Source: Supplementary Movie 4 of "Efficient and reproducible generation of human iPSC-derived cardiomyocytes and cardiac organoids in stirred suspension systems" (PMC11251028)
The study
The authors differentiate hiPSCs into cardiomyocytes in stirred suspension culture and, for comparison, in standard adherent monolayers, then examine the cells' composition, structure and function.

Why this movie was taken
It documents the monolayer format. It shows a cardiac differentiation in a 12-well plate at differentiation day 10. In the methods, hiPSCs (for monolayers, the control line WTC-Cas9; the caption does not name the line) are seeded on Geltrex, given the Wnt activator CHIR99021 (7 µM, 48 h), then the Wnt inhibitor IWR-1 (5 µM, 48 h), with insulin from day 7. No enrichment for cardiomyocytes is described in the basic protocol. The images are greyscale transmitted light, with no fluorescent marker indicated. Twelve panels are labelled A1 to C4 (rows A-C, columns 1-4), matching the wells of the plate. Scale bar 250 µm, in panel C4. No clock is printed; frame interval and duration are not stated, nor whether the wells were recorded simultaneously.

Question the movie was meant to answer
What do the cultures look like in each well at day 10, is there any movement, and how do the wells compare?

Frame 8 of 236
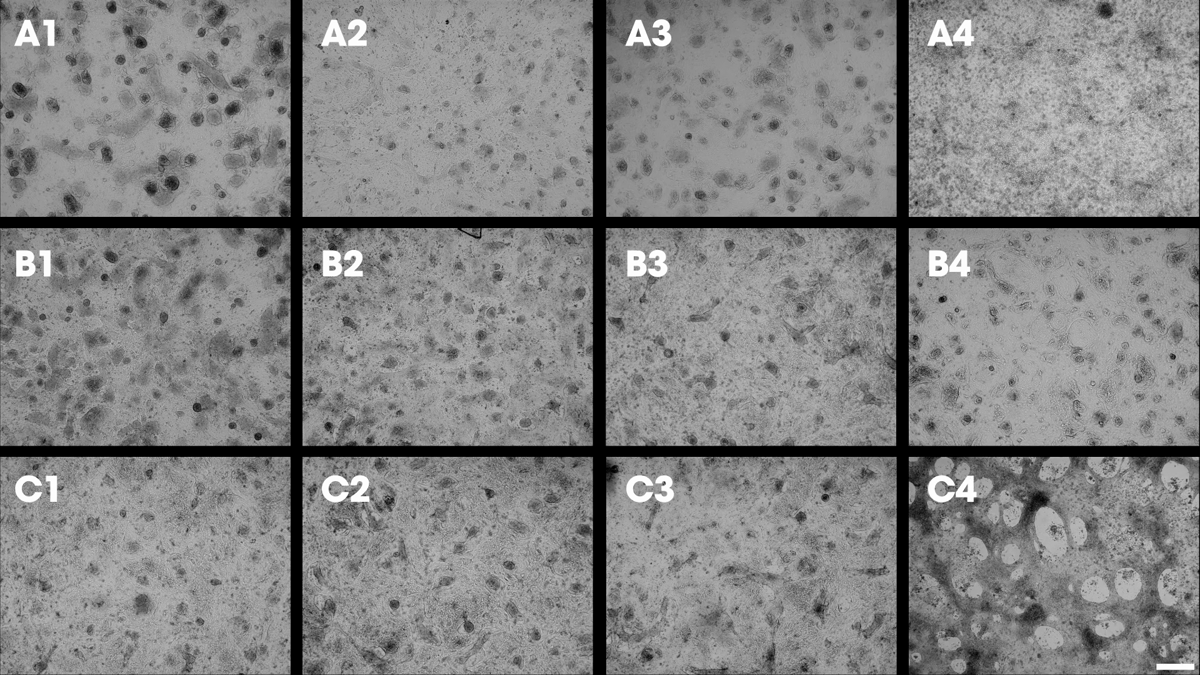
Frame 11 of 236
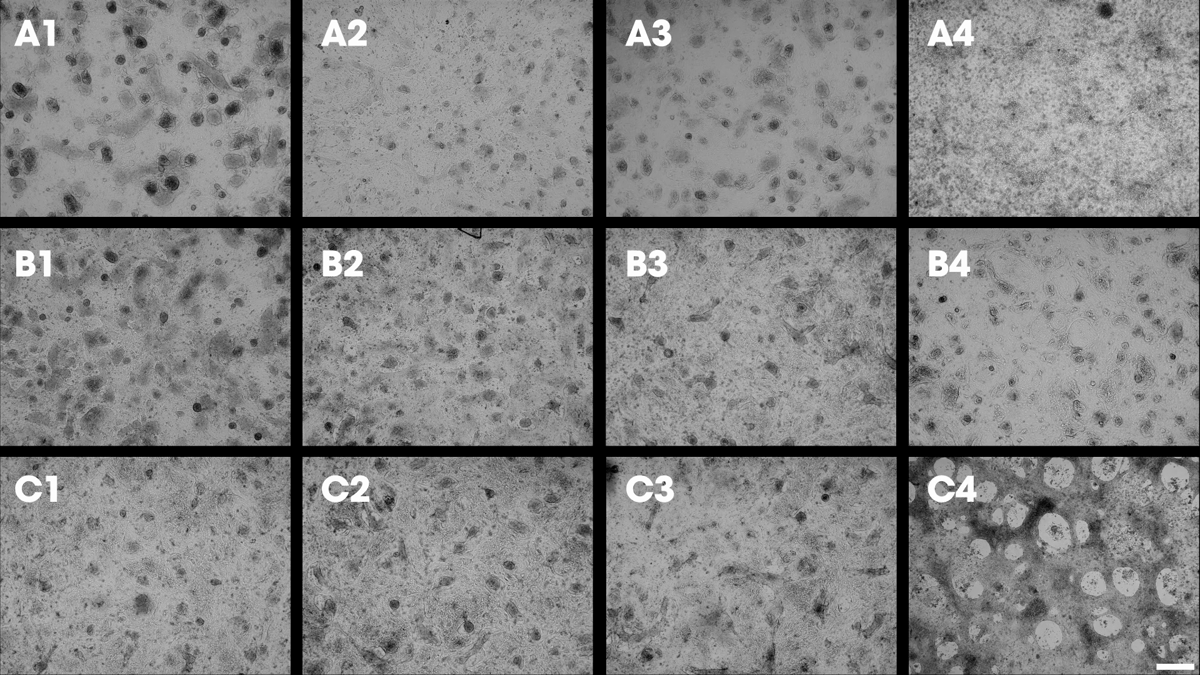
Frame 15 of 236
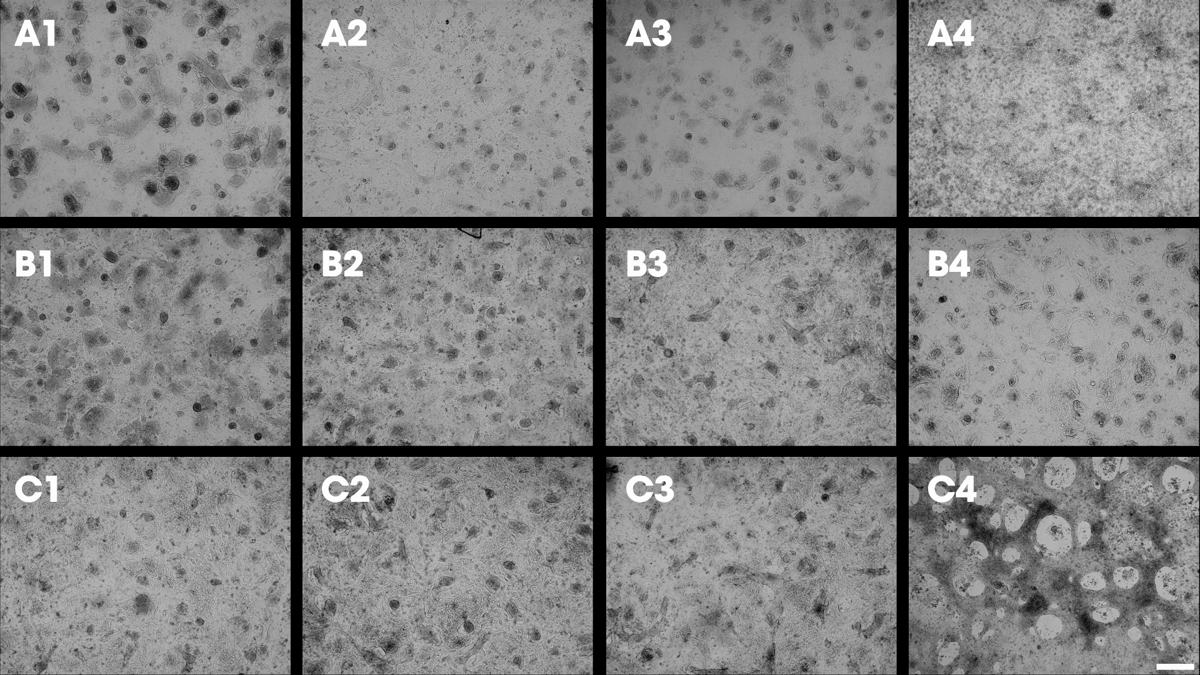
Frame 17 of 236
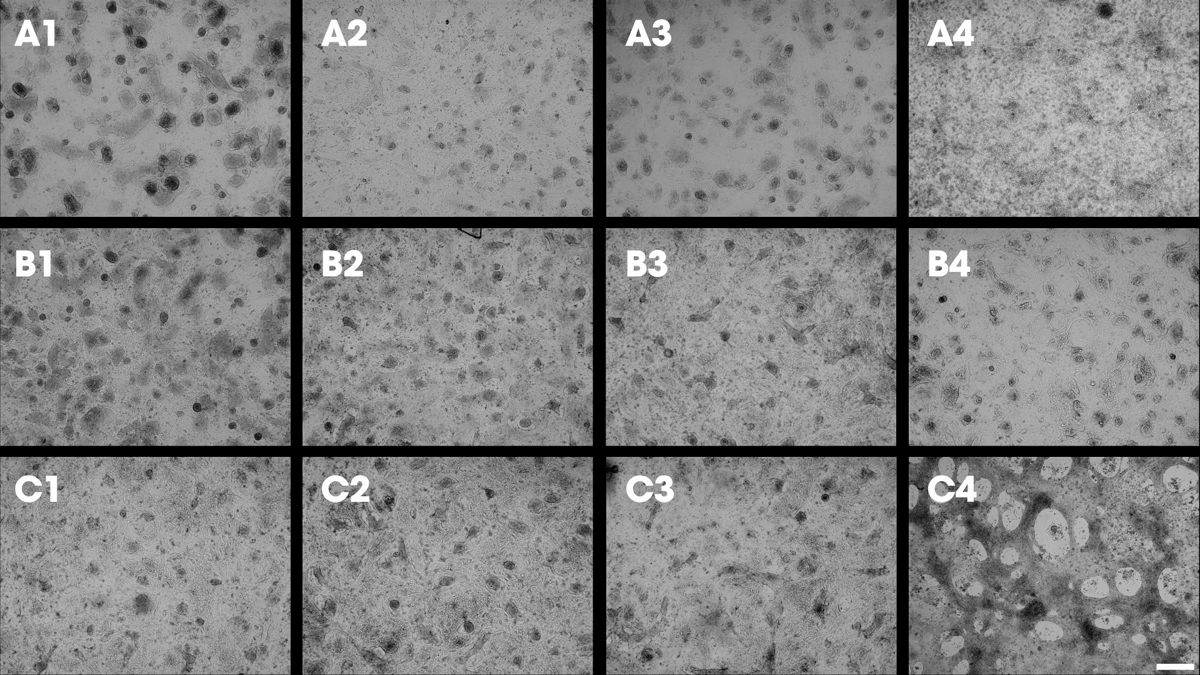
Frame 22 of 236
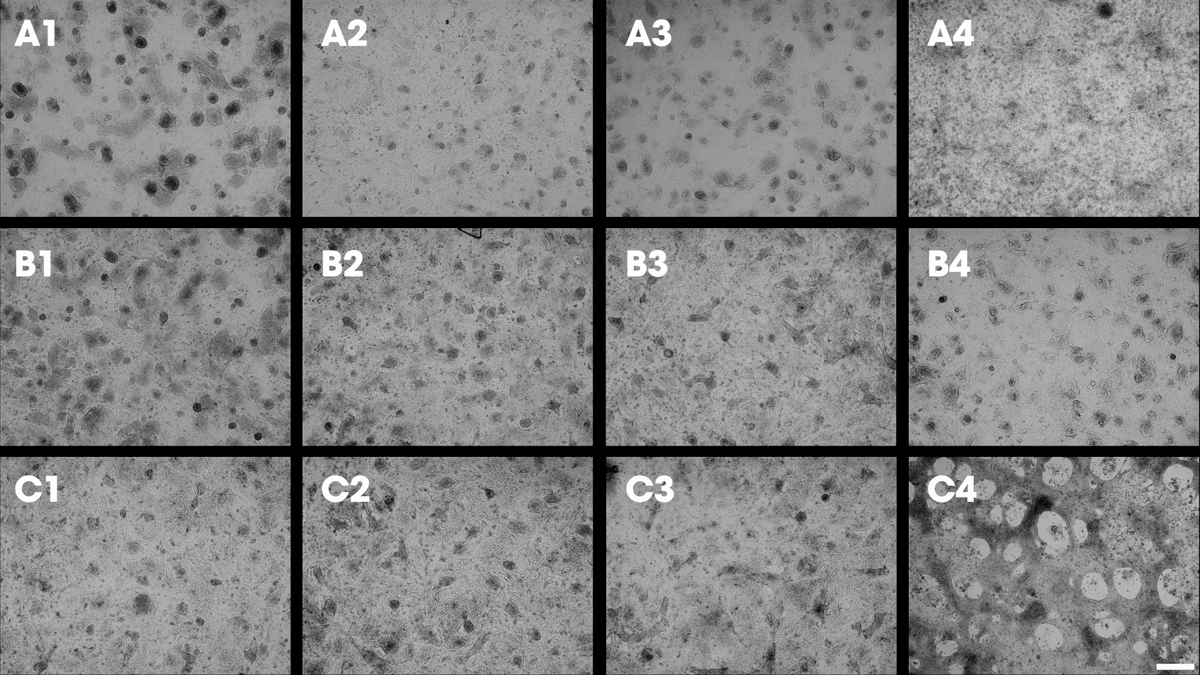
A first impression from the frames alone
Shortening in C4 may circulate round the field (possible re-entry) rather than spread once from a pacemaker. Seen in frames and notes: the order is upper tissue, then lower-right openings, bottom knots, bottom-left patch and far left edge. The next upper shortening starts as the last regions let go (frames 11-22, and around 50-60), so some region is short at every phase. A single pacemaker would normally leave a common rest; A4 shows one. C4 also cycles about four times as often as A4 (about 12-14 versus 48 frames). Established: excitation can circulate around obstacles or poorly conducting areas in cardiomyocyte sheets, giving rapid sustained activity without a pacemaker. Inference: the openings could serve as obstacles. The notes describe the lag only as downward conduction or slow force development and do not consider a closed loop. Passive stretching by late regions, or a pacemaker outside the field with winding conduction, remain possible.

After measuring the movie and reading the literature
Beat waves sweep well C4; circling stays unproven
In one well of young heart-muscle cells each contraction sweeps from the top edge of the view to the bottom so slowly that some patch is always contracting, but the movie cannot tell a source at the top edge from a wave that circles there or out of view.

What cannot be settled comes first. No electrical signal, pacing test or wider view exists for this well, and the geometric test meant to separate a point source from a rotating wave tied. The cause of the rhythm in C4 is therefore untested.

What is seen is clear, in one well and eight cycles. C4 is a perforated beating sheet; its clip is 115 frames shown twice, with 70 distinct images. In 8 of 8 beats the upper tissue darkens before the centre and the bottom, as a U-shaped band moving down and outward. Some tissue is darkening at 69 of 69 steps, whereas two still wells measure zero and a third under 1%. Well A4 shows a quick wave followed by rest in 3 of 3 beats. The observation stands, with one limit: the sweep fills 0.50-0.87 of a cycle in motion-corrected tissue but only 0.16-0.61 in fixed pixels, so the handover to the next beat is not firmly timed.

Does the wave circle? Not round the central or lower-right openings: phase winding there is zero at all 62 time points, and a simulated rotor would have been detected. Round the openings behind the printed label the answer is mixed. Average winding is -1, which a simple focal wave does not produce, and the left edge follows the label region in 6 of 8 beats. But the winding is present at 35 or only 19 of 62 points depending on smoothing, crosses poorly coherent pixels, and reverses order in 2 of 8 beats; the left-to-top delay ranges from 0 to 6.5 frames while beating continues. A stable circuit there is unlikely.

The best account is a fast source at or beyond the top edge with slow conduction, about 60% (inference). Fitted origins lie within 22 rows of the top edge in 6 of 8 beats and above it in 2. A rotating wave centred at that edge or out of view fits equally well and keeps about 25%. Faster spread after longer pauses is suggested but not established.

Movie 3 shows no stable rotation by eye, with no winding test. Fig. 1, Supplementary Fig. 1 and the text passages read contain no wave analysis. Spontaneous focal waves and re-entry in cardiomyocyte cultures are both published. Whole-well voltage or calcium mapping would decide.

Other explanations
R1. Re-entry round the openings behind the printed C4 label: about 10%. For: average winding -1, as a clockwise wave there should give; at wide smoothing -1 at 35 of 62 time points, including much of beats 1-3. The left edge follows the tissue below the label in 6 of 8 beats, as a loop needs. Against: at narrow smoothing -1 at only 19 of 62, 0 at 37 and +1 at 6, with 0 through the first 18 time points; coherence on the path falls to 0.08-0.37. The left edge leads by 0.9 and 1.4 frames in 2 of 8 beats. Left-to-top delay is 0.5, 0.1, 0.0, 1.8, 4.2, 5.5, 6.5, 3.0, 1.6 frames; about 110 px at 29-47 px/frame should take about 2-4, met in about 1 of 9. Cycles of 7.3 and 8.2 frames occur while the loop is absent, though 9.65 does too.

R2. Re-entry with core at the top edge or outside the view: about 25%. For: rotor models with the core near the top edge fit as well as a focal one; one cycle corresponds to about 2 mm of travel, so a circuit would fit in the well (inference); C4 is fast and slower-moving than A4 (about 18-29 v 52-71 px per display frame). Against: no full turn is seen, and cycle length varies by 12%.

R3. Extra sources at the left edge, added to any of the above: about 25%. For: left leads in 2 of 8 beats.

R4. Passive stretch as the whole explanation: under 5%; the band moves continuously. It may distort edge timing, and active shortening was not measured separately.

R5. Playback artefact: excluded for the wave itself by removing duplicates; the loop point at frames 115-116 is a false jump.

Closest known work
Nearest: PMC4452796 (passages opened), neonatal rat monolayers. Most spontaneous activity was focal; spontaneous re-entry on glass was shown by calcium maps and a closed time/phase path. Same: spontaneous activity, same question and kind of test. Differs: rat, calcium signal, and the path closed stably; here it does not.

PMC5715012 (passages opened), hiPSC tissue sheets: label-free motion mapping shows one-way waves at baseline and anchored or meandering spirals after E-4031. Differs: drug-induced, electrical recording.

PMC7070090 (passages opened), hiPSC-CM rings: spontaneous circulating waves, fast beats, no long rests, slower conduction. Differs: imposed ring, calcium proof.

PMC7210299 (passages opened): paced hiPSC-CM layers mapped from about day 10, with heterogeneous conduction.

PMC10850789, PMC7031392: abstracts only.

Left as new: only that one unselected day-10 well shows a fast, nearly rest-free mechanical wave. No new mechanism.

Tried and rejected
Areal-strain phase map: 20 singularities, all at the 2nd amplitude percentile or below, not trusted. Border loops: winding -1 or -2 through very low coherence, uninterpretable. Whole-field source fit: failed in 3 of 8 beats. Focal v spiral fit: tie, so geometry does not decide. Cycle v sweep time: r=0.23, p=0.58; cycle v gap: r=0.62, p=0.10. Faster sweep after longer gap: r=-0.90, p=0.006, n=7, but the two share a time point; without it r=-0.67, p=0.07, n=8, so not established. Preceding cycle v sweep: r=-0.58, p=0.17. Bottom timing differs by up to about 2 source frames between fixed and motion-corrected pixels, changing the sweep fraction from 0.50-0.87 to 0.16-0.61. Movie 3: motion energy only. Failed view: a check.

